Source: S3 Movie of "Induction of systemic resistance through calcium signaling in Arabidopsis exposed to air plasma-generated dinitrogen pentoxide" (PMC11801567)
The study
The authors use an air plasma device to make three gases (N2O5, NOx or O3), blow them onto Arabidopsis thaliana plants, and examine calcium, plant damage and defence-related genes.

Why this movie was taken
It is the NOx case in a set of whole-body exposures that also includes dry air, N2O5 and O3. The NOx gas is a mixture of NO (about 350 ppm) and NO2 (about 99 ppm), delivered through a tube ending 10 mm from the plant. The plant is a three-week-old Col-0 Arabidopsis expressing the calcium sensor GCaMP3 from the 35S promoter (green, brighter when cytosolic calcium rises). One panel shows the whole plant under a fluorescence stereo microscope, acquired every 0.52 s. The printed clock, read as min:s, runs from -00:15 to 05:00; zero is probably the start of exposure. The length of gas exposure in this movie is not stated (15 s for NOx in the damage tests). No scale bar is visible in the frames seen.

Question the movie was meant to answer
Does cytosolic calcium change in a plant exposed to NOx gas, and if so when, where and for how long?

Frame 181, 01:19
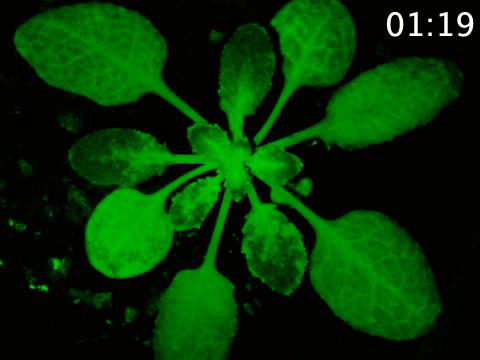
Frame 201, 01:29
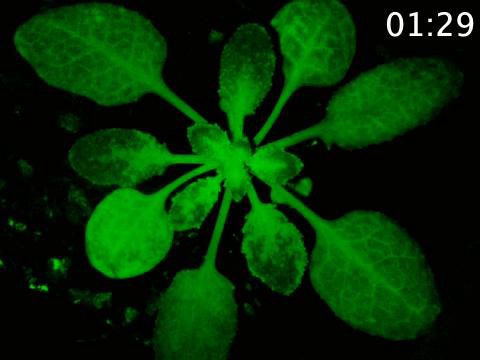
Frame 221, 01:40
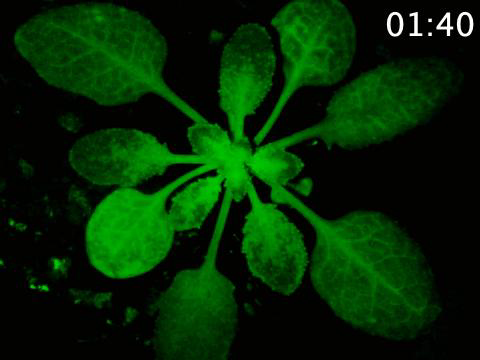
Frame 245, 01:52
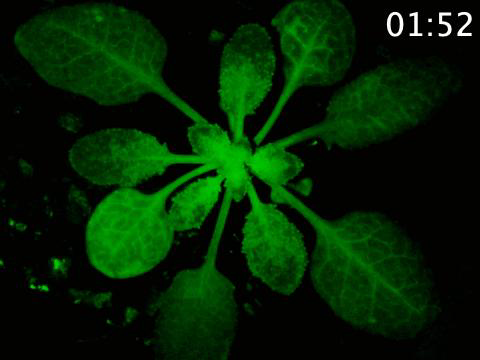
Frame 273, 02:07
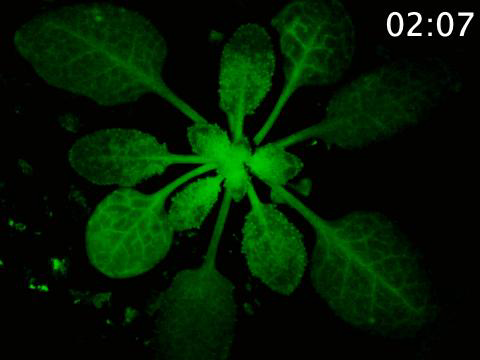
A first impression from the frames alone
A calcium wave in a young leaf stops at a sharp transverse line, and the tip beyond it stays dim. Seen: GCaMP3 rises from base to tip in this leaf, then stops at a nearly straight edge by about 02:07. The edge persists to 05:00, although no such edge is evident before exposure. The notes report that the tip made only a small, separate early rise. Established: Arabidopsis leaves mature from tip to base, so the tip is the oldest tissue of a young blade. Inference: the line may be a developmental boundary. The tip would then act like an old leaf (brief response, then cleared or refractory), while the base acts like young tissue (late and sustained). Other explanations are closed plasmodesmata, acid quenching of the sensor, or local gas injury because the tip sticks out. A wave stopping at a line inside one blade is not explained by gas dose alone unless the dose itself had a sharp edge.

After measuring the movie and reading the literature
Slow calcium front stalls inside a young leaf
In one young leaf of one plant blown with NOx gas, a slow calcium front crept up from the stalk, sharpened and almost stopped about three quarters of the way up until the film ended; the authors describe a similar slow front in another film, but why this one stalls is untested.

The tests that would decide the cause are missing: no vein or maturity map, no second NOx plant, no re-challenge, and a film that ends about two minutes into the stall. What follows is one leaf of one plant, 1 of 5 young leaves measured there.

In this NOx movie the old leaves brighten first, mostly within about 15-30 s. The top young leaf behaves differently. A calcium rise enters from its petiole and climbs towards the tip. With each position divided by its own pre-exposure brightness, the front slows, reaches about three quarters of the measured axis by 170-190 s, and then moves only a few pixels. As it slows, its edge narrows from 19-37 to about 3-7 pixels, although later fits are mixed. Drift, saturation and compression do not explain it, and two dry-air young leaves show almost no step.

The first reading needs correcting. On the right third, a weak step existed before gas. The tip is not silent: its interior rises 1.8-fold before the front nears it and ends, relative to baseline, close to the leaf base. The outstanding region is the band just below the line.

The best comparison is the local N2O5 movie. A covered young leaf there shows a sharp base-to-tip front, divided by the midrib, with stepped edges. A sharp line inside one blade therefore need not reflect gas dose. Its left half nearly pauses, then advances; its right half has no clear pause, and even the pause is faster than the NOx stall. The late rise near that tip is uncertain because dry-air leaves also drift upward. So the moving front repeats in 1 of 4 other movies and the lasting stall in none.

The paper describes this slow mode for local N2O5, about 20 um/s, and its Fig 4C shows the tip lagging. My estimate here, about 14 um/s before the stall, is similar. The paper says nothing of a front or stall in the NOx plant. Known waves also slow, attributed to amino-acid diffusion, but diffusion should widen an edge. The narrowing suggests a local limit in the tissue; that is inference.

A maturity boundary remains possible, since vein maturation runs tip to base and a step in the lower-middle leaf ends at a similar relative position. Weak steps in other leaves and a different position in the N2O5 plant speak against it. Boundary, compartment, refractory tip and simple pause cannot be separated. New is one stalled example of a wave already described.

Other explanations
1. Developmental (tip-to-base maturity or sink-to-source) boundary (~20%; overlaps with a tissue limit). For: vein maturation is basipetal (PMC9467654); the S5 tip responds least (dF/F0 0.13-0.4 vs 0.7-0.8); a distal step in the S3 lower-middle leaf ends at a similar place (0.81 of its axis vs 0.78), though a travelling front there was not verified. Against: left and small-left leaves show only 0.22 and 0.09 late; S2 step sits at 0.61; the S5 front moves through at least most of the blade; the S3 tip does not respond like an old blade, which rises earlier and far more. No maturity marker.
2. Plain diffusion of an elicitor that thins (~10%). For: known waves slow with time (PMC9586480). Against: this edge narrows 3- to 7-fold and a plateau remains.
3. Tip refractory after its own early response (~7%). For: tip half-rise 48-54 s precedes the front. Against: the early rise is small and persists. Not excluded.
4. Tip injury or acid quenching (~2%). Against: tip F never falls below baseline, unlike the O3-injured S4 tip (0.8-1.0). No pH or death stain.
5. Shadow, fold, drift, codec, saturation (~1%). Against: the edge travels, then holds; outline fixed. The right-side baseline step may exaggerate the line there.

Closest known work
Nearest, PMC11801567 (source, opened): slow base-to-tip front in a young leaf, midrib avoided, ~20 um/s. Differs: N2O5, local exposure, front moves on. Left as new: the same kind of front in one leaf after whole-body NOx, sharpening and nearly stopping for ~2 min.
PMC9586480 (opened, passages): wound, touch, glutamate and salt waves slow with time, initial local speeds 7.5-11.8 um/s, attributed to amino-acid diffusion. The slowing is the same; in the passages read there is no standing edge.
PMC9467654 (opened, passages): basipetal maturation of phloem transfer cells; no calcium.
PMC10582025 (opened, passages): volatile-evoked calcium in guard cells then mesophyll; no standing line in the passages read.
PMC12411437 and PMC10511701: search results only.

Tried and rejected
Rejected: repeated frames (none identical), codec row and drift, saturation, lamp flicker as cause (shared with debris), quenching below baseline.
Control: two S1 dry-air young leaves have distal steps of only 0.01-0.09 in F/F0 against 0.7-1.6 in the S3 leaf. Those S1 leaves drift up to F/F0 1.4, which weakens claims about small late rises, including the S5 tip.
Looked for and not clearly found: the same stalled front in the other four S3 young leaves (lower-middle ambiguous; left and small-left weak; small-right has a bright tip rim instead), and in S2 (fixed patchy step of 0.57-0.87 at 0.61 of the axis, no front).
Literature: nine searches found no report of a standing calcium edge within a leaf; the search covers titles and abstracts only.

